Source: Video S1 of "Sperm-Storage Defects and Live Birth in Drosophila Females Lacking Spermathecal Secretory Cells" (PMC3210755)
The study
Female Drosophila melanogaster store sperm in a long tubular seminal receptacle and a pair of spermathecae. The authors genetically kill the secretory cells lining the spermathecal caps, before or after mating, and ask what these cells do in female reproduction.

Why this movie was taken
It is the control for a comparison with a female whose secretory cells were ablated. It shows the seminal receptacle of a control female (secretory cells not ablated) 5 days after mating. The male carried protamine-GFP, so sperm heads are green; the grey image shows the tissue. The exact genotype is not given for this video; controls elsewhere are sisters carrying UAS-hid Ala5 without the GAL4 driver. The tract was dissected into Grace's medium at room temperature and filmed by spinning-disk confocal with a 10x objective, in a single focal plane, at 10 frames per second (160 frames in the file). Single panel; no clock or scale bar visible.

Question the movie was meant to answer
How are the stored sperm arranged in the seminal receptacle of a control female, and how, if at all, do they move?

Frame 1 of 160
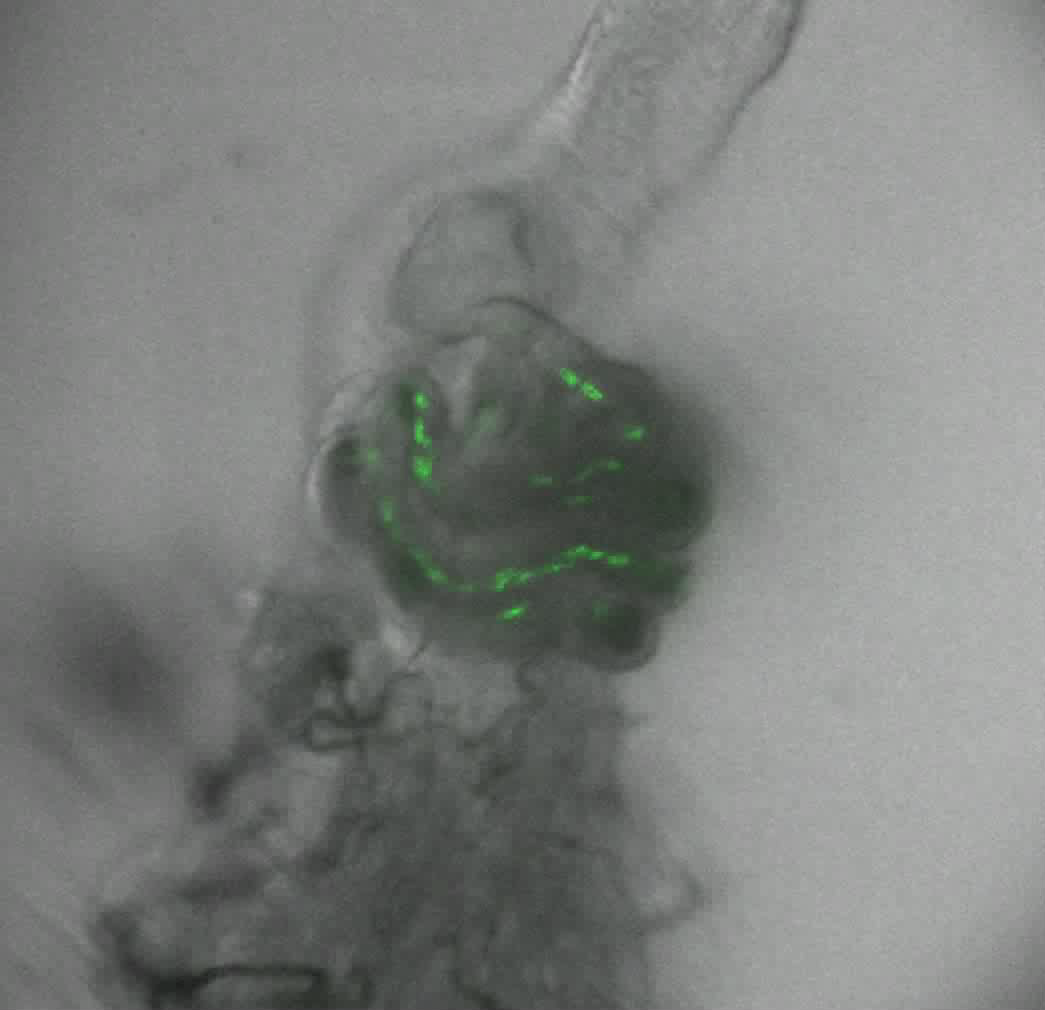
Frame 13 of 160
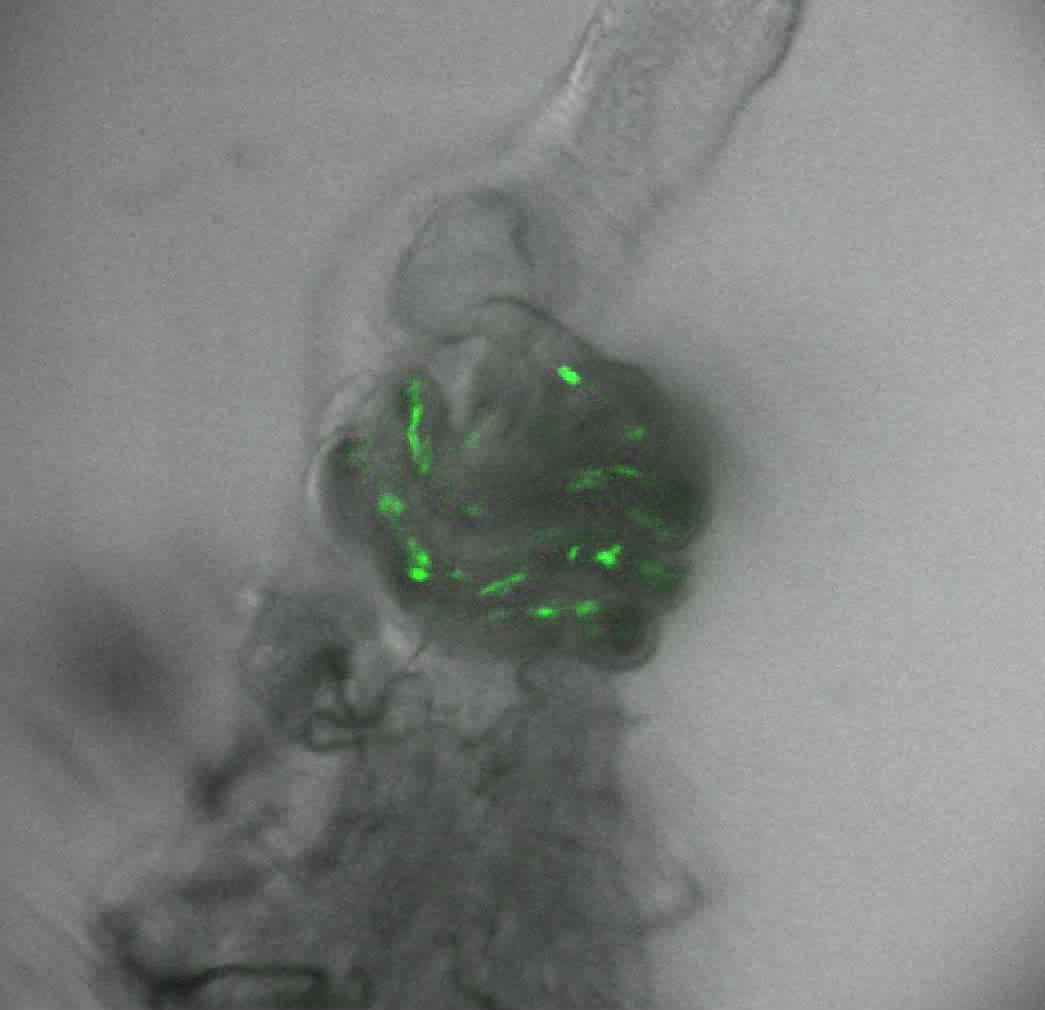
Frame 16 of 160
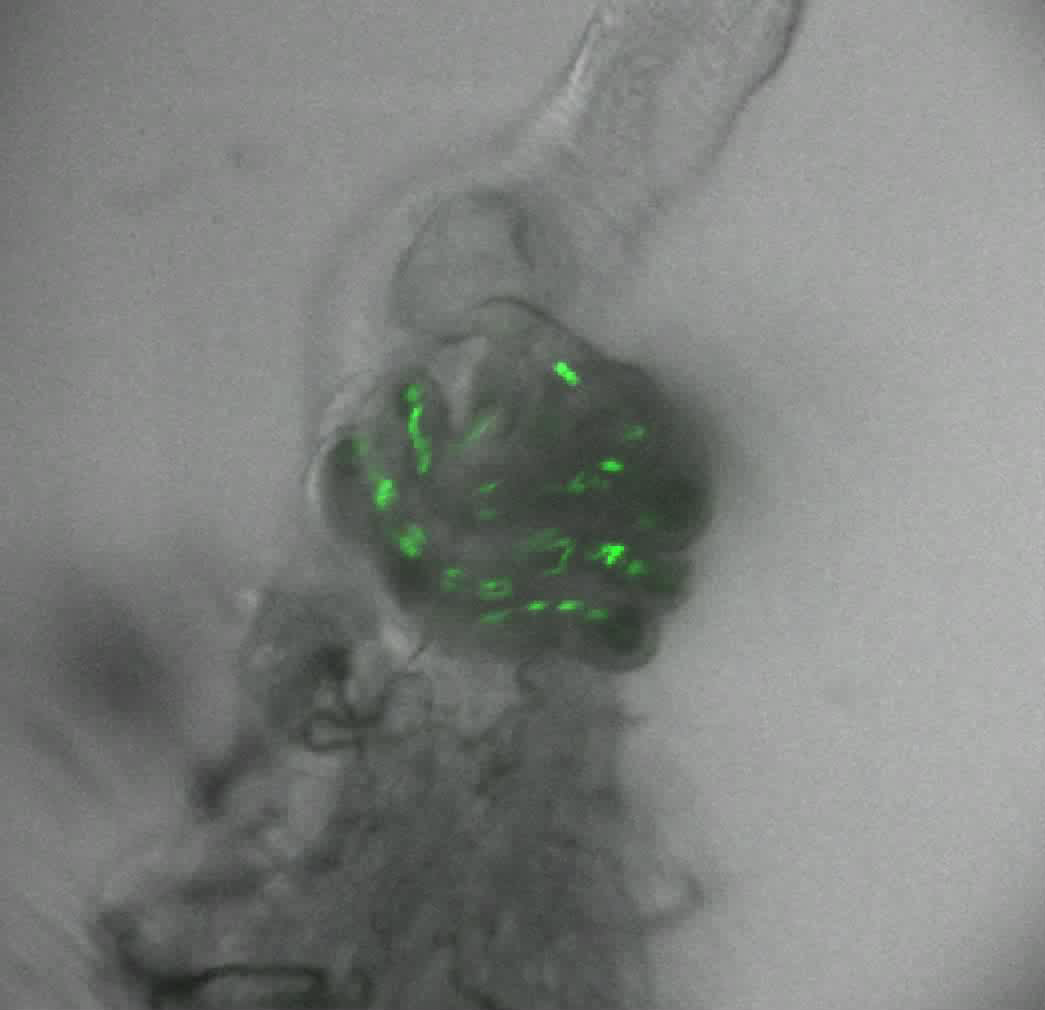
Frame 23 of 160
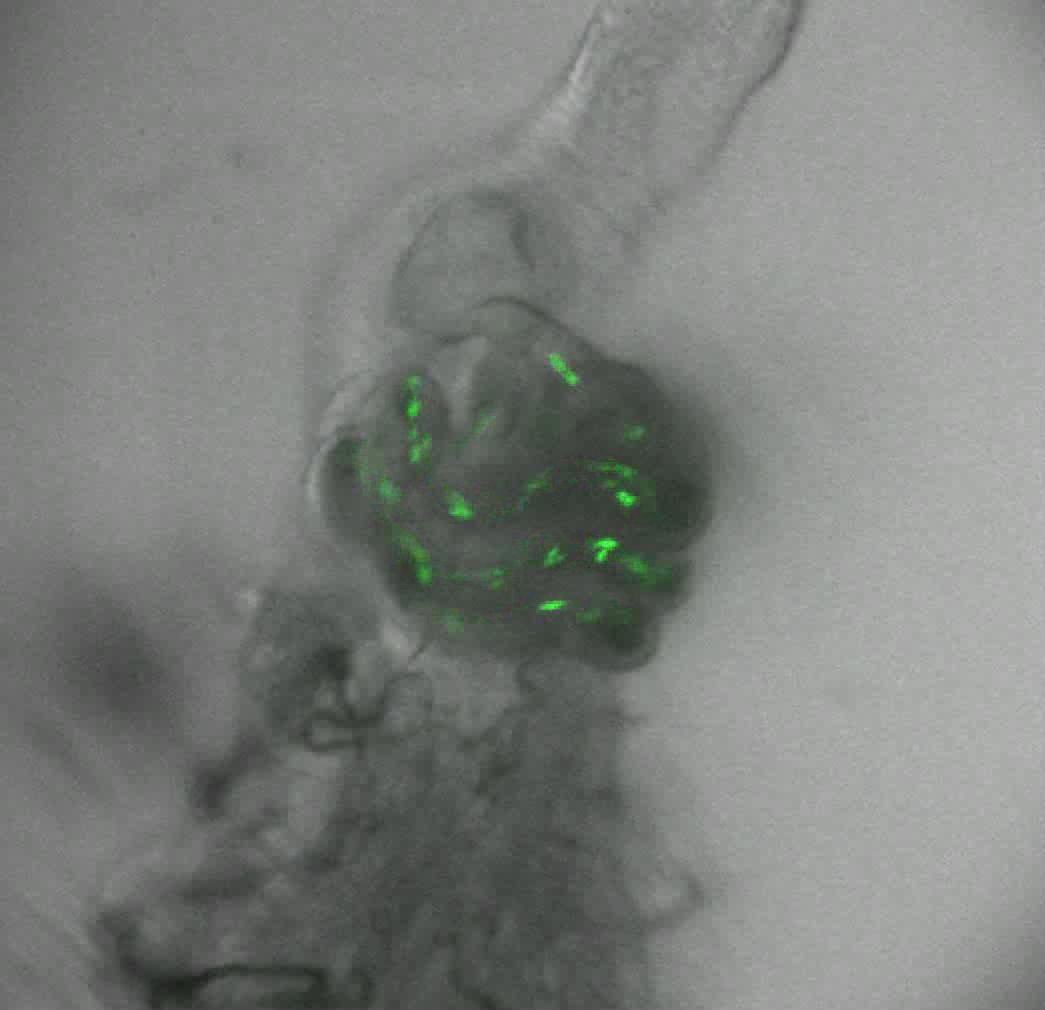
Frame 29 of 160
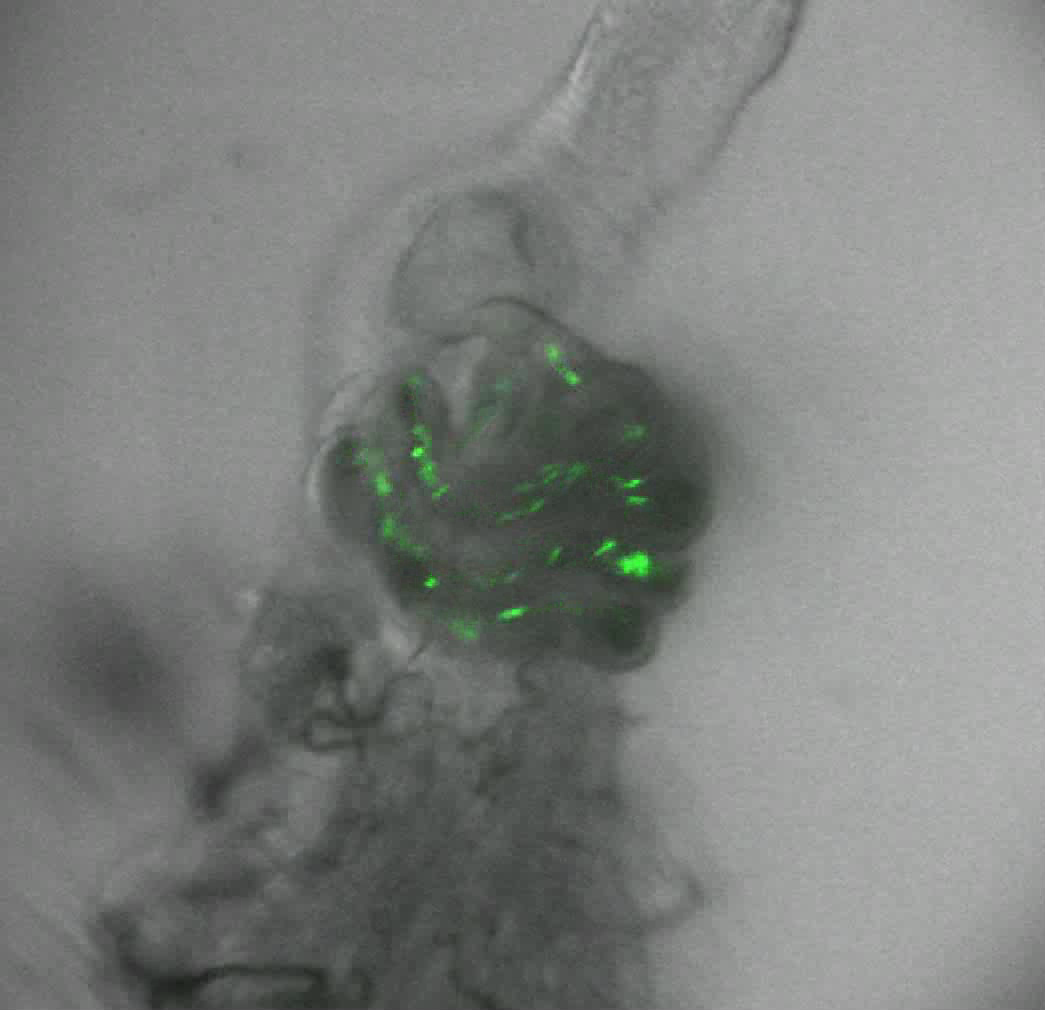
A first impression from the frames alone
Single sperm pass a parked sperm along the same short route in two separate episodes. Seen: in frames 1-5 a head lies on the outer-edge side of the parked head. The two merge into one compact spot by frames 10-16, then a head draws out on the other side (frames 19-31) and fades by about frame 41. The same sequence returns much later: a head beside the parked one in frames 119-123, merged in 127-132, out on the far side in 136-146, gone by 150-151. Each pass takes about 3-4 s and goes the same way, with no pass evident in the sampled frames between. The notes read these as separate pairs joining and parting. Inference: a slow one-way lane where sperm slip past a held cell, unlike the back-and-forth streams elsewhere. Heads could exchange roles during the merge, with the parked one leaving and the arrival parking, which would make the site a relay. Two passes cannot establish a period.

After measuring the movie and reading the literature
Two sperm glide past one parked sperm
In one sparse stretch of one fruit fly's sperm-storage tube, a sperm head stays fixed for 16 seconds while, in two episodes about 12 seconds apart, another head comes up the same path, overlaps it almost completely, and a head leaves on the far side.

The deciding test, marking one head to see which one leaves, cannot be run on this movie. What follows rests on two passes at one site in one control female.

One limb of the seminal receptacle on the oviduct side holds very few sperm heads, so individuals can be followed. One head stays put for all 16 s. In 2 of 2 approaches another head comes along the limb, merges with it, and a head comes out on the far side. The first reader saw this correctly.

A trap had to be cleared first. The grey tissue picture is effectively a single still, while the green sperm pattern slides right by about 16 px. Measured without this limb the drift is 0.135 px/frame; the parked head moves 0.149 px/frame with 0.7 px scatter. It is therefore fixed in the tissue, and the two apparent side-by-side tracks collapse onto one path.

Pass 1 merges in frames 9-12 and pass 2 in frames 129-132; nothing crosses between. I built artificial pairs from the parked head itself, clipped like the movie. The merged widths (sd 6.1 and 6.6 px) match a separation of about 0 and at most about 5 px; end-to-end contact at 13 px would give about 10. The heads truly overlap. The simplest reading, about 75%, is that a swimming sperm slips alongside a still one.

Some measurements point the other way. Pass 2 slows on arrival and leaves faster, and on straight-line fits both departures start before the extrapolated arrivals (131.4 versus 133.7; 9.0 versus 14.4), as an exchange would give. Curved fits to the departures remove the gap. The parked head is also brighter and wider after pass 2, though it was already brightening. A side-by-side exchange thus stays open at about 15%. A one-way lane is not supported: two passes cannot show direction, and a head on the arrival side of this limb advances and then returns. Why the head is parked is untested.

The ablated-female movie shows only a near-immobile clump and cannot test the event. The paper reports only that control sperm are motile and unclumped; Figs 2, 3, S1 and Table S1 contain no motion data. The nearest work tracked heads in the receptacle, nearly all trailing their tails. The passing itself I found nowhere, but it is an ordinary consequence of motile and still sperm sharing a tube. The event is real; its interest is modest.

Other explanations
1. Relay or exchange: about 15%. An end-to-end hand-over is opposed by the calibrated separation (13 px would give sd about 10, observed 6.1 and 6.6). A side-by-side swap is not excluded; the early departures, the speed change and the brighter, wider parked head after pass 2 favour it. It requires the newcomer to stop within about 1-2 px of the old spot.
2. Different tube limbs crossing in projection: about 8%. The movers share the parked head's curve before and after it instead of crossing at an angle. No depth data exist (single plane), so this cannot be excluded; different depths within one lumen are also possible.
3. Drift or compression artefact: under 2% for the passes, which are 10-20 times faster than the drift and survive 15-frame keyframe refreshes. Drift fully explains the parked head's creep and the double track.
Separate claim, a regulated one-way lane: under 5%. Two passes with no reverse pass is p = 0.5 (two-sided). A head on the arrival side of the same limb goes from s 152 (f31) to 129 (f76) and back to 146-152 (f100-103). For it: three traverses in a neighbouring thin limb all run one way, p = 0.25 two-sided, connection unknown.

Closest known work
Nearest: PMC3098850 (opened): two-colour sperm tracked in the female tract and seminal receptacle; 220 of 222 moved with the head trailing. Same: individual heads tracked in the receptacle. Left as new: single heads overlapping and passing a stationary head, 2 events, not described in the passages read.
PMC3210743 (opened): commentary stating that stored sperm swim actively in both organs, citing earlier work; no passing events.
PMC10847118 (opened): narrow proximal and wide distal lumen, heads oriented proximally at 24 h; anatomy only in the passages read.
PMC10786823 (opened) and PMC5765343 (opened): sperm motility and storage mutants; no passing found. PMC11418169 (opened): metabolism in storage; mentions reduced or no motility in storage as a general idea.
Searches found nothing closer; they cover only titles and abstracts of open papers.

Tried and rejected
Grey-channel registration gave zero drift everywhere, which first suggested that the parked head creeps and the passes use separate lanes. Keyframe noise then showed the grey image to be static; drift was re-measured from green without this limb and both readings were dropped. My earlier statement that the mover does not pause and keeps a steady speed was withdrawn after a check: speed changes around the merger. The slope-histogram measure of direction was not used, as it mixes drift and crossing streams. Two-Gaussian fits inside the merger are unstable, so merged width was calibrated against simulated pairs. Brightness could not settle identity because of clipping and slow brightening. Pass 1's incoming line rests on 4 frames. A check failed on memory. No physical speed is claimed: there is no scale bar.

